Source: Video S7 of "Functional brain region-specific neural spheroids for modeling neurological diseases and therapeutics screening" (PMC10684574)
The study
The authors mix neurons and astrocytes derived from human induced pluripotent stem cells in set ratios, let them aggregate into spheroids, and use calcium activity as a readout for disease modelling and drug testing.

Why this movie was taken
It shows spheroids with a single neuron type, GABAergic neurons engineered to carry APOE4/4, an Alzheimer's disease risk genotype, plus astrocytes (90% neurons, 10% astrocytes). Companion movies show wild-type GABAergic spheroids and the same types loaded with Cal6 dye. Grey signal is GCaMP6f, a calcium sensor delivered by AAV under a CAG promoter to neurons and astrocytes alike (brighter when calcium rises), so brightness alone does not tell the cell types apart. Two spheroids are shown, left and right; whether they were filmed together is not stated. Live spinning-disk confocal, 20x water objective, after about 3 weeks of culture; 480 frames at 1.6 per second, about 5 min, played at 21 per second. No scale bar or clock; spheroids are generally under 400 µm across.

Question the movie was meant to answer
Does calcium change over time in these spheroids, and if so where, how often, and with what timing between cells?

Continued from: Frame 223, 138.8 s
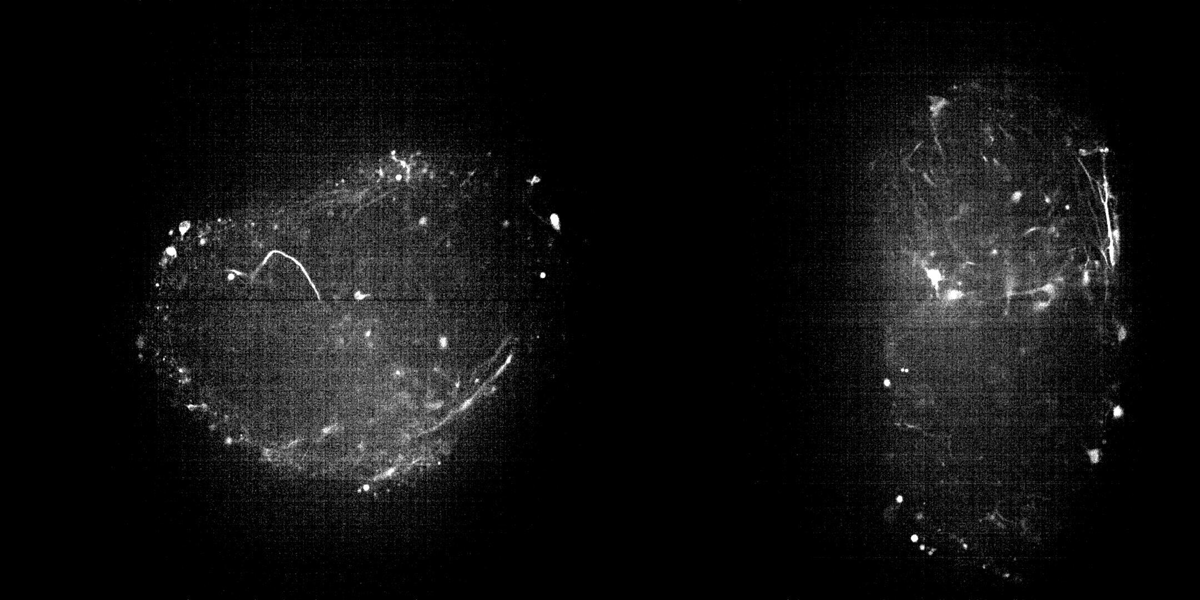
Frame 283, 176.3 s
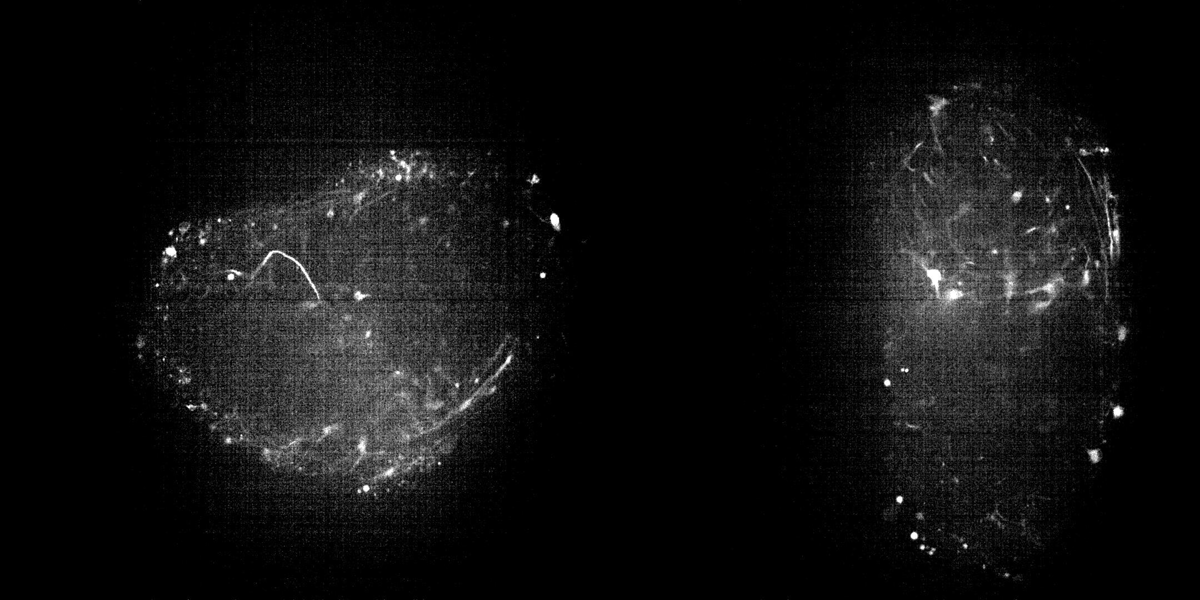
The three left-spheroid cells loaded at 138.8 s all recover by 145.0 s, but one after another. The rim cell is already falling, the deeper interior cell falls from about 140 s and the upper interior cell from about 142 s. Such a sequence fits separate clearance better than a common inhibitory stop.

Later the small cell beneath the upper margin fills from about 155 to 165 s and again from 169 s, and the first branched cell near the lower margin climbs from about 159 s and stays loaded, flickering, at 176.3 s. These two were also loaded together around 20 to 35 s, so they may be coupled, though two episodes are few. The rim cell loads weakly near 152 s and fully from 167 to 171 s, when the interior cell does not follow. A patch at the end of the arched neurite brightens from about 172 s.

In the right spheroid, the fibre-rich group loads together a seventh time, from about 153 to 162 s. A border cell with an upright process is active before and after it, near 145, 151 and 168 s. The forked marginal process recovers by about 145 s, and the bent process refills from about 166 s.

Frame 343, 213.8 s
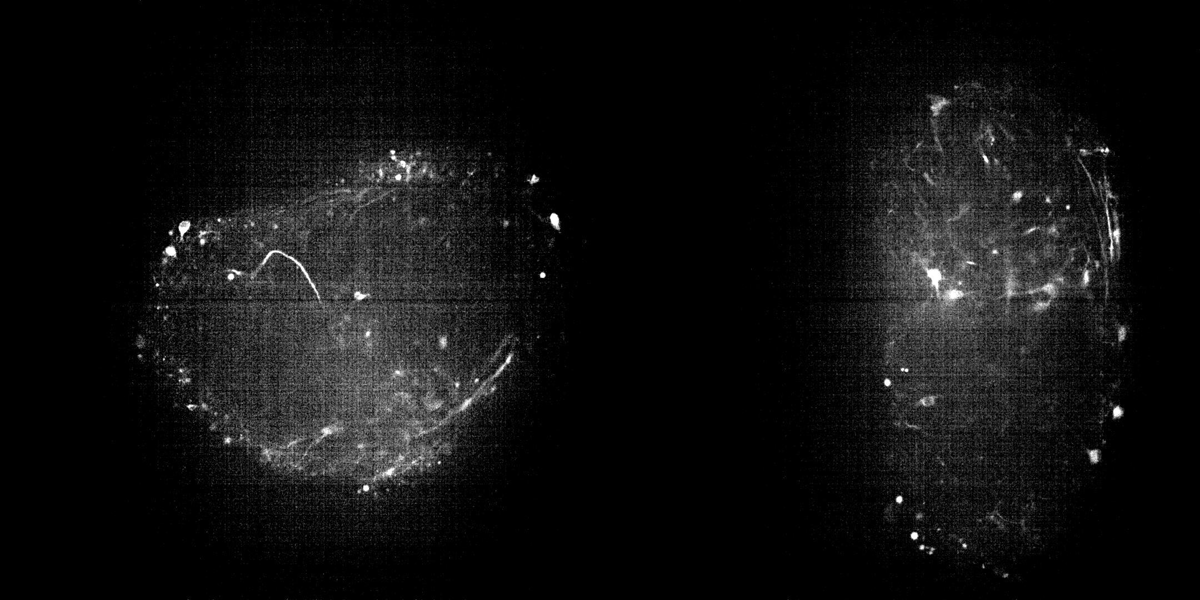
The left spheroid's rim cell and deeper interior group load together once more, then apart. The branched cell near the lower margin and the small cell beneath the upper margin recover by about 187 s, the branched cell ending an episode of some 25 s. Near 190 s the rim cell, the interior cell and its faint neighbours all rise within about a second. From about 209 s the interior group rises again, but the rim cell follows only at 213.1 s, when the interior cell is already falling. Shared drive, if present, is therefore loose. The second branched cell near the lower margin starts to fill again at about 211 s.

In the right spheroid, the fibre-rich group loads together an eighth time from about 179 to 187 s and a ninth from about 204 to 212 s. Between them, from about 190 to 203 s, a border cell and a sparser-half cell are active, and the bent process, bright at 182.5 s, peaks again near 195 s. Activity in the pauses suggests that these cells are excited, or released from inhibition, when the group is quiet. Near the ninth event's end, a process in the fibre-rich half begins a slower rise and a sparser-half cell flashes.

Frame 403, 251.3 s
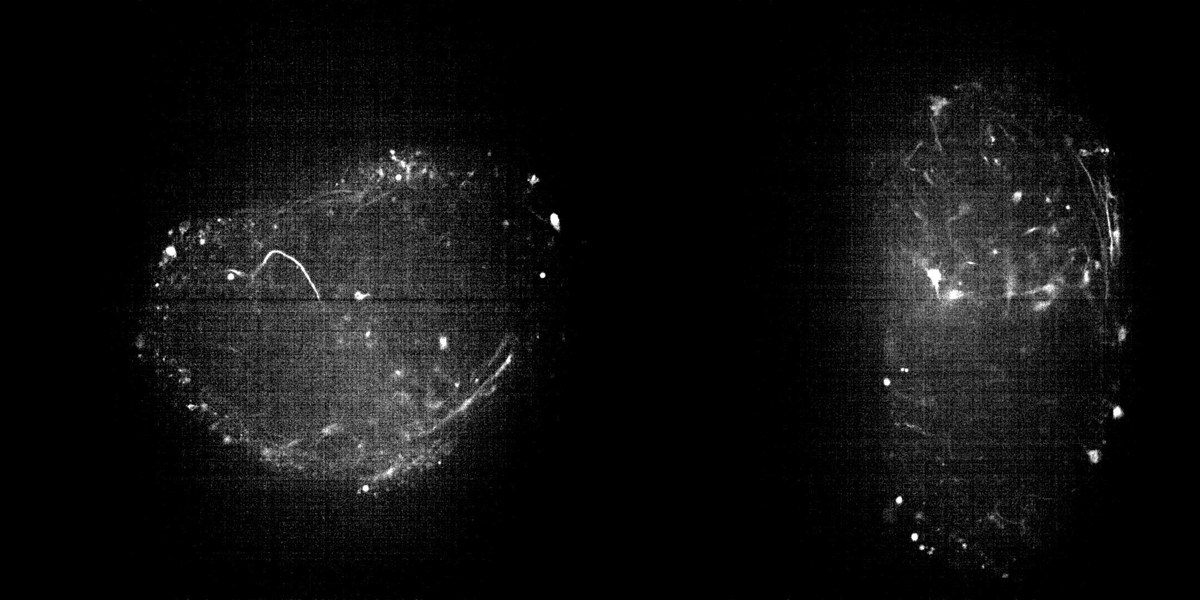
The right spheroid now shows two tempos of calcium side by side. The fibre-rich group loads together a tenth time, from about 229 to 237 s, each cell filling and clearing within about 9 s. In the same half, two neighbouring thin structures rise and fall far more slowly: one, already rising, fades until about 235 s, and the other climbs from about 215 s, peaks near 227 s and fades until about 255 s. A rise lasting tens of seconds fits store release in an astrocyte better than a spike burst, though shape and marker cannot confirm it. The bent process loads abruptly at 237.5 s, just as the group recovers.

In the left spheroid, the rim cell loads at 229.4, 234 and 245.6 s. The interior cell rises weakly near 231 s and strongly from about 248 s, each time 2 to 4 s after a rim event. A lag that varies, and a rim event at 234 s with no interior response, argue against a fixed connection. The second branched cell near the lower margin ends its episode by about 227 s. Beneath the upper margin, one cell stays raised from about 219 to 245 s while another fires brief bursts within that time.

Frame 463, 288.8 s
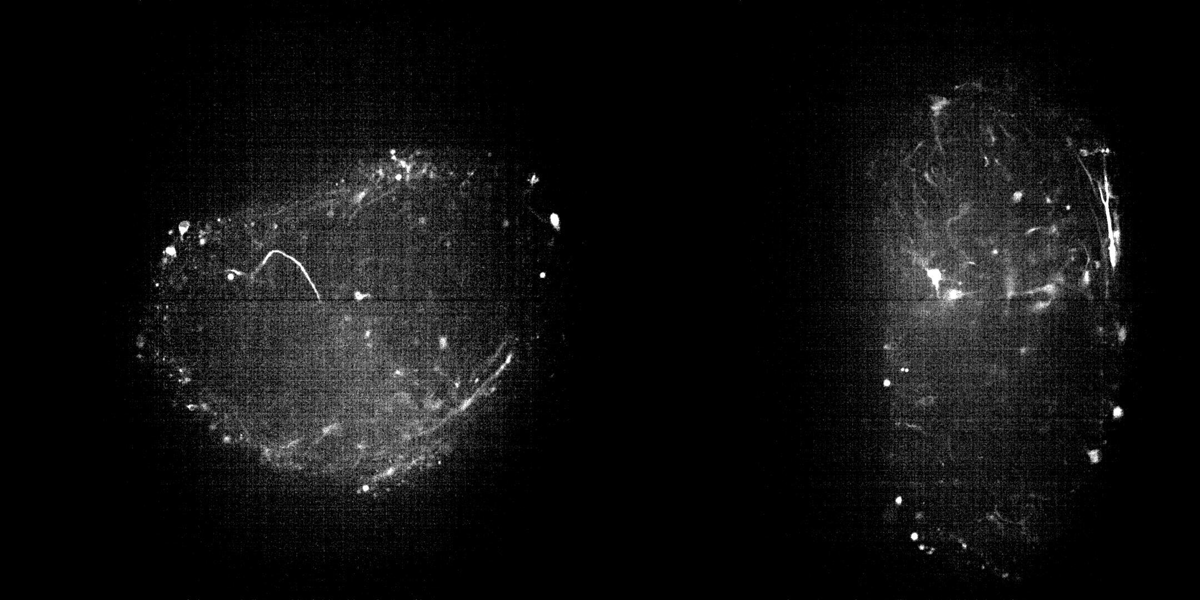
The right spheroid's fibre-rich half completes an eleventh joint event, from about 255 to 263 s, and a twelfth, from about 278 to 285 s. Twelve events with starts 21 to 29 s apart, about 25 s on average, show that this region has a steady shared rhythm. The sparser half and the left spheroid do not follow it. As the twelfth ends, the forked process in the marginal bundle fills strongly from about 284 s, probably through local calcium entry or release, since neighbouring bright cells hold steady.

In the left spheroid, the rim cell loads at about 259, 269 and 287.5 s. The interior cell clears by about 255 s, rises moderately near 263 s, about 4 s after the rim cell, and does not respond to the rim event at 269 s. At 287.5 s both start together and the interior cell's faint neighbours join. Close pairing thus recurs too often to ignore but not reliably enough to prove a link.

Beneath the upper margin, one cell is raised from about 258 to 275 s, a second bursts twice during that time, and a third fires near 280 s. Their overlap offers no support for mutual inhibition.

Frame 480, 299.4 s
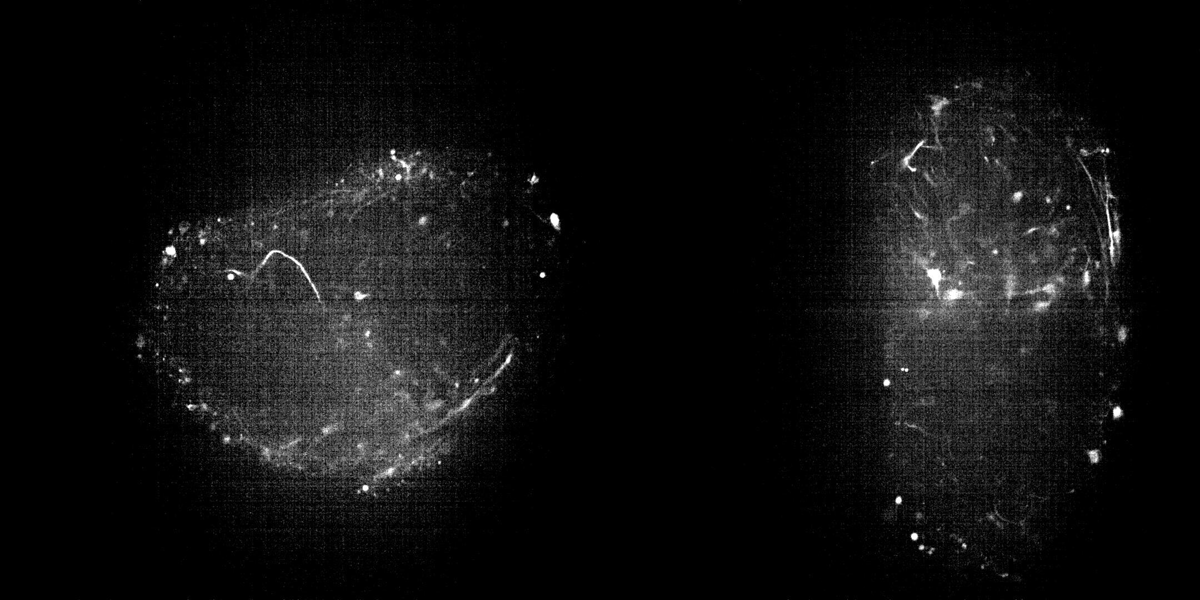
The left spheroid's rim cell and deeper interior group clear their shared calcium load within the same few seconds. The rim cell, which loaded twice in quick succession, fades from about 290 s, the interior cell from about 291 s, and both are near rest by about 294 s. Beneath the upper margin, one cell loses calcium as another begins a slow rise from about 290 s that holds to the end.

In the right spheroid, the fibre-rich group is at rest after its twelfth event, and cells that favour the pauses are active again: a border cell and a sparser-half cell are loaded from about 288 s, and the bent process refills from about 293 s and is strong at 299.4 s. The forked marginal process recovers by about 297 s.

Over five minutes, the left spheroid shows single cells and one small group bursting irregularly, while half of the right spheroid loads calcium in a regular shared rhythm. GABAergic neurons with few excitatory partners can therefore sit in tissue that synchronizes, at least within a region. The movie alone cannot say whether neurons or astrocytes set the rhythm, or attribute it to APOE4/4.

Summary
These spheroids pack GABAergic neurons and a few astrocytes into tissue in which each cell can load calcium through voltage-gated channels or internal stores, then clear it with pumps. In the right spheroid, cells in the fibre-rich half do this together: a small border cell, at least four other cells or processes and the diffuse mesh around them load twelve times, for about 6 to 9 s each, with starts 21 to 29 s apart (mean about 25 s). The sparser half and the left spheroid do not follow. In the left spheroid, activity is irregular. The rim cell loads about 20 times and clears over a few seconds. A deeper interior cell loads 12 times, in most of them with several faint neighbours. Two separate branched cells near the lower margin each show two long episodes, near 19–43 and 159–186 s, and near 81–100 and 211–228 s. In the right spheroid, the bent process fills near 21–38, 76–86, 182, 195, 238 and 293–299 s, and the forked marginal process fills repeatedly from 44 to 142 s and again from 284 s. Short, fast events fit neuronal bursting; rises of tens of seconds could be astrocytic.

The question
Yes, calcium changes over time, at three scales of coordination. Single cells and processes cycle at intervals from several seconds to over two minutes. A small group around the left interior cell fires together. Half of the right spheroid is rhythmically synchronous: its two clearest cells follow each other closely (r = 0.85), the mean signal of that half rises about 4% with each event, and steady bright bodies within it do not change, which argues against focus. No event fills a whole spheroid. The left rim and interior cells start within 4 s of each other in 11 of 12 interior events, where 6 to 7 would be expected by chance, so their coupling is suggestive but weak. Background brightness fell by about a quarter, probably by bleaching, but this slow fall cannot produce the events. The companion wild-type GCaMP6f movie also shows repeated bursting, and one of its spheroids becomes rhythmic at about 9 s late in the recording, so rhythm itself is not evidence for an APOE4/4 effect. Cell types remain unresolved.

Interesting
The 25 s rhythm is confined to one half of the right spheroid. I am confident of the synchrony, not of its cause. In immature human neurons, gap-junction blockers abolished joint oscillations while blocking chemical synapses did not, although those oscillations were induced and faster [PMC12607754]; mouse cultures with about 80% GABAergic interneurons showed almost no network bursts on their own [PMC12790722]. Electrical or astrocyte coupling, or depolarizing GABA, could explain the difference. Gap-junction and GABA-A blockers, with cell-type-specific GCaMP, would separate these.

Several border and sparser-half cells of the right spheroid tend to be active between the group's events, more than expected by chance in an exploratory test. Inhibition from the group would do this, as would independent cells with favourable timing. Longer recordings and a GABA-A blocker would test it. Cells beneath the left spheroid's upper margin, by contrast, show no consistent alternation.

The synchronous region coincides with the half that has the richer mesh and a rounded outline. Fusion of two aggregates is a plausible guess, with uneven mixing or viral delivery as alternatives. Staining for neuronal, astrocyte and connexin markers, with time-lapse imaging of aggregation, would distinguish these.

